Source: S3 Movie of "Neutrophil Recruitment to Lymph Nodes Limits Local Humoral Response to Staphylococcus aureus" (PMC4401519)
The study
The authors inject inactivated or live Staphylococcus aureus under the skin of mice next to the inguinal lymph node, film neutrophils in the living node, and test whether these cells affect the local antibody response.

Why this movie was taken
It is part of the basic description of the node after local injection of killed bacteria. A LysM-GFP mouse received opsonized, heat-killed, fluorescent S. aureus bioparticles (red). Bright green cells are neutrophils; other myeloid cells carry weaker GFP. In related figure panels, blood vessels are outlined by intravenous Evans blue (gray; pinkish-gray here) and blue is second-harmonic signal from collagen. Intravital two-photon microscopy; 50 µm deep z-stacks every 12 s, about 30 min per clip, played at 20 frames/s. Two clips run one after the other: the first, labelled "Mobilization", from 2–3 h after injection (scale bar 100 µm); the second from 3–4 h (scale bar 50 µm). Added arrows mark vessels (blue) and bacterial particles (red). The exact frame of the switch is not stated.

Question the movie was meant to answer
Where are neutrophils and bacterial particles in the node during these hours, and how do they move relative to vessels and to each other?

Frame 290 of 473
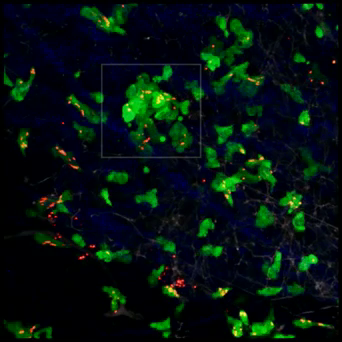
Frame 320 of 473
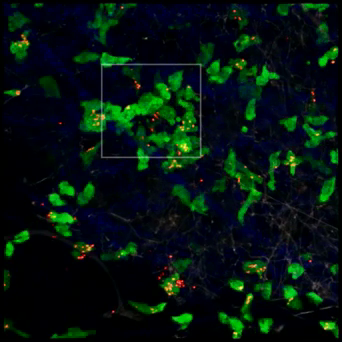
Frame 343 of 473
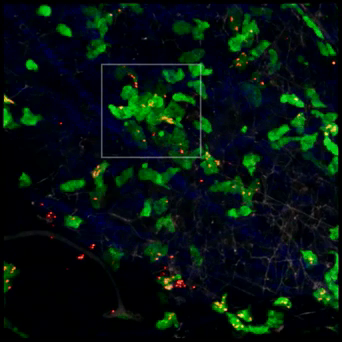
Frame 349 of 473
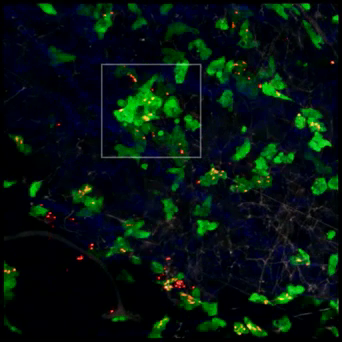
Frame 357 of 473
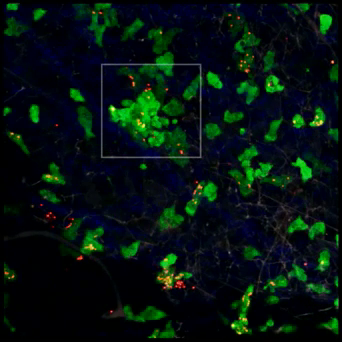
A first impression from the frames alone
A crawling neutrophil may leave behind a round GFP-bright body that then stays fixed. Seen: no isolated round body is evident at this site at frames 253-290. At 297 an elongated GFP cell with a rounded end lies over the site, and at 311 a cell with a tapered rear lies just beyond it. From 320 to 473 a small round GFP-bright body stays there while several cells pass. Inference: the cell may have shed a rear fragment, an anuclear cytoplast or a migrasome-like remnant. Established: migrating neutrophils can shed membrane structures, and neutrophils in S. aureus infection can become anuclear cytoplasts. Alternative: the body was already there, covered or at another depth. The earlier notes treated such bodies as pre-existing possible death fragments; here the origin may be deposition by a living cell.

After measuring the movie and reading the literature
The round body was there before the cell
Frame by frame, the one small green body that a crawling neutrophil seemed to leave behind in a mouse lymph node is already at the same place, with about the same size and brightness, in 18 of the 21 frames checked before that cell moves over it and then leaves.

First, what cannot be tested: the movie is a flat projection, so depth is unknown, and there is no DNA, membrane or death dye. All claims concern one body in one clip.

The first reader saw a neutrophil stretched over a site at frame 297 and a small round GFP-bright body there from 320, and proposed that the cell had left it. The late part is right: the body stays within a few pixels to frame 473, and after 15 of 15 merges with passing cells it reappears 0.2-3.2 px from where it was. The early part is wrong. In 18 of the 21 frames 260-280 the body stands alone at the same place. The chosen stills missed it because other cells adjoined or covered it.

The suspected cell, recognisable by one red particle, is at 260-268 a separate object about 15 px away. It overlaps the body at 281-298, shows a thin neck at 297-298, and leaves with the neck stub and particle. Across this overlap the body moves 0.6 px. Its area is 36.8±1.8 px before and 35.8±1.8 after; summed green 4043±150 and 3989±186. Its peak stays within one pixel in 21 of 21 frames. Drift is 1 px or less up to frame 280 and cannot fake the earlier presence.

Some measurements point the other way. The departing cell's summed green is about 15% lower than before contact, but the body gains only about 1%. Pooled later frames show slightly smaller area and higher green; brightness dips at 381-430; the shape does not round steadily; and nearby fibres shift more than the body does. None of these removes the body from the earlier frames.

So the cell most likely passed over, and probably touched, a pre-existing body. Adhesion is inferred from the neck and not tested. The event shows that a neck followed by separation is not proof of shedding.

The body's origin is not filmed. At clip start it is the end of a strip joined to another cell, which withdraws by 257; deposition then is possible but indistinguishable from contact. S1, S2 and S5 gave 0 of 3 clear repeats and were not a clean test.

Fig 2, S2 Fig and S3 Text, and the passages read, do not report such bodies. The nearest paper opened describes neutrophils engulfing neutrophil remnants in inflamed lung (PMC1716176). Nothing new is established: the deposition finding as stated is not real.

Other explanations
1. The 297-300 cell deposited the body: about 2%. For: neck then separation looks like shedding; the cell's summed green falls about 15%. Against: body isolated in 18 of 21 earlier frames, no matching gain in the body.
2. Old body removed during 281-298 and an equal one left at the same point: about 2%. Against: peak within 1 px throughout. A cell's own bright spot could in principle mimic it.
3. Overlap in depth without physical contact: about 25%; a sub-case that leaves the main conclusion intact. For: 50 µm projection, coarse z; in 15 of 15 merges the body simply reappears. Against: a continuous thin neck at 297-298.
4. An EARLIER cell deposited it at clip start: about 10-15%, separate from the event above and unsettled. At 248-252 the body is the bright end of a green strip joined to a particle-laden cell, which withdraws at 253-257. Against: the similar picture at 297-300 involves a pre-existing body, so the look is not diagnostic; no frames exist before 247-248 and 247-253 lie in a fade.
5. Repeated frames, caption or compression artefact: under 1%. Frame differences are steady with no zero steps; the caption lies elsewhere.

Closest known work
Nearest opened: PMC1716176 (passages), electron microscopy of LPS-inflamed mouse lung with neutrophils engulfing apoptotic neutrophils and remnants. Same: neutrophils meeting possible neutrophil remnants. Differs: fixed lung, true engulfment, identity known; here no engulfment or identity is shown. Also opened in passages: PMC6881817, neutrophil behaviours, swarms and particle uptake in lymph nodes after influenza vaccination, no fixed body described in those passages; PMC7683517, intravital review. Abstracts only: PMC10431918, PMC11251984, PMC13105093 and PMC13419584, on uropod detachment, neutrophil migrasomes and cytoplasts. Left as new: nothing established; only one unexplained contact with one unidentified body.

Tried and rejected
Viewed every frame 278-326 and most of 248-277 at the site; tracked the body and three others; compared position, area, intensity and shape; followed the peak through overlap; profiled the neck; GFP bookkeeping. Drift rejected as a cause of the early presence (local fibre drift 1 px or less at the 260, 270 and 280 windows). Looked at eight later departures: body visible again each time; most show no neck, and contact at 470 is broad. 'Rounding up with time' dropped as evidence, because the trend is not steady. First cell-area script failed partway and was replaced by a check. My earlier draft count (17 of 20) was wrong; it is 18 of 21. Real frame spacing is uncertain: about 226 frames for a stated 30 min does not match 12 s per frame, so times are given as frame numbers.

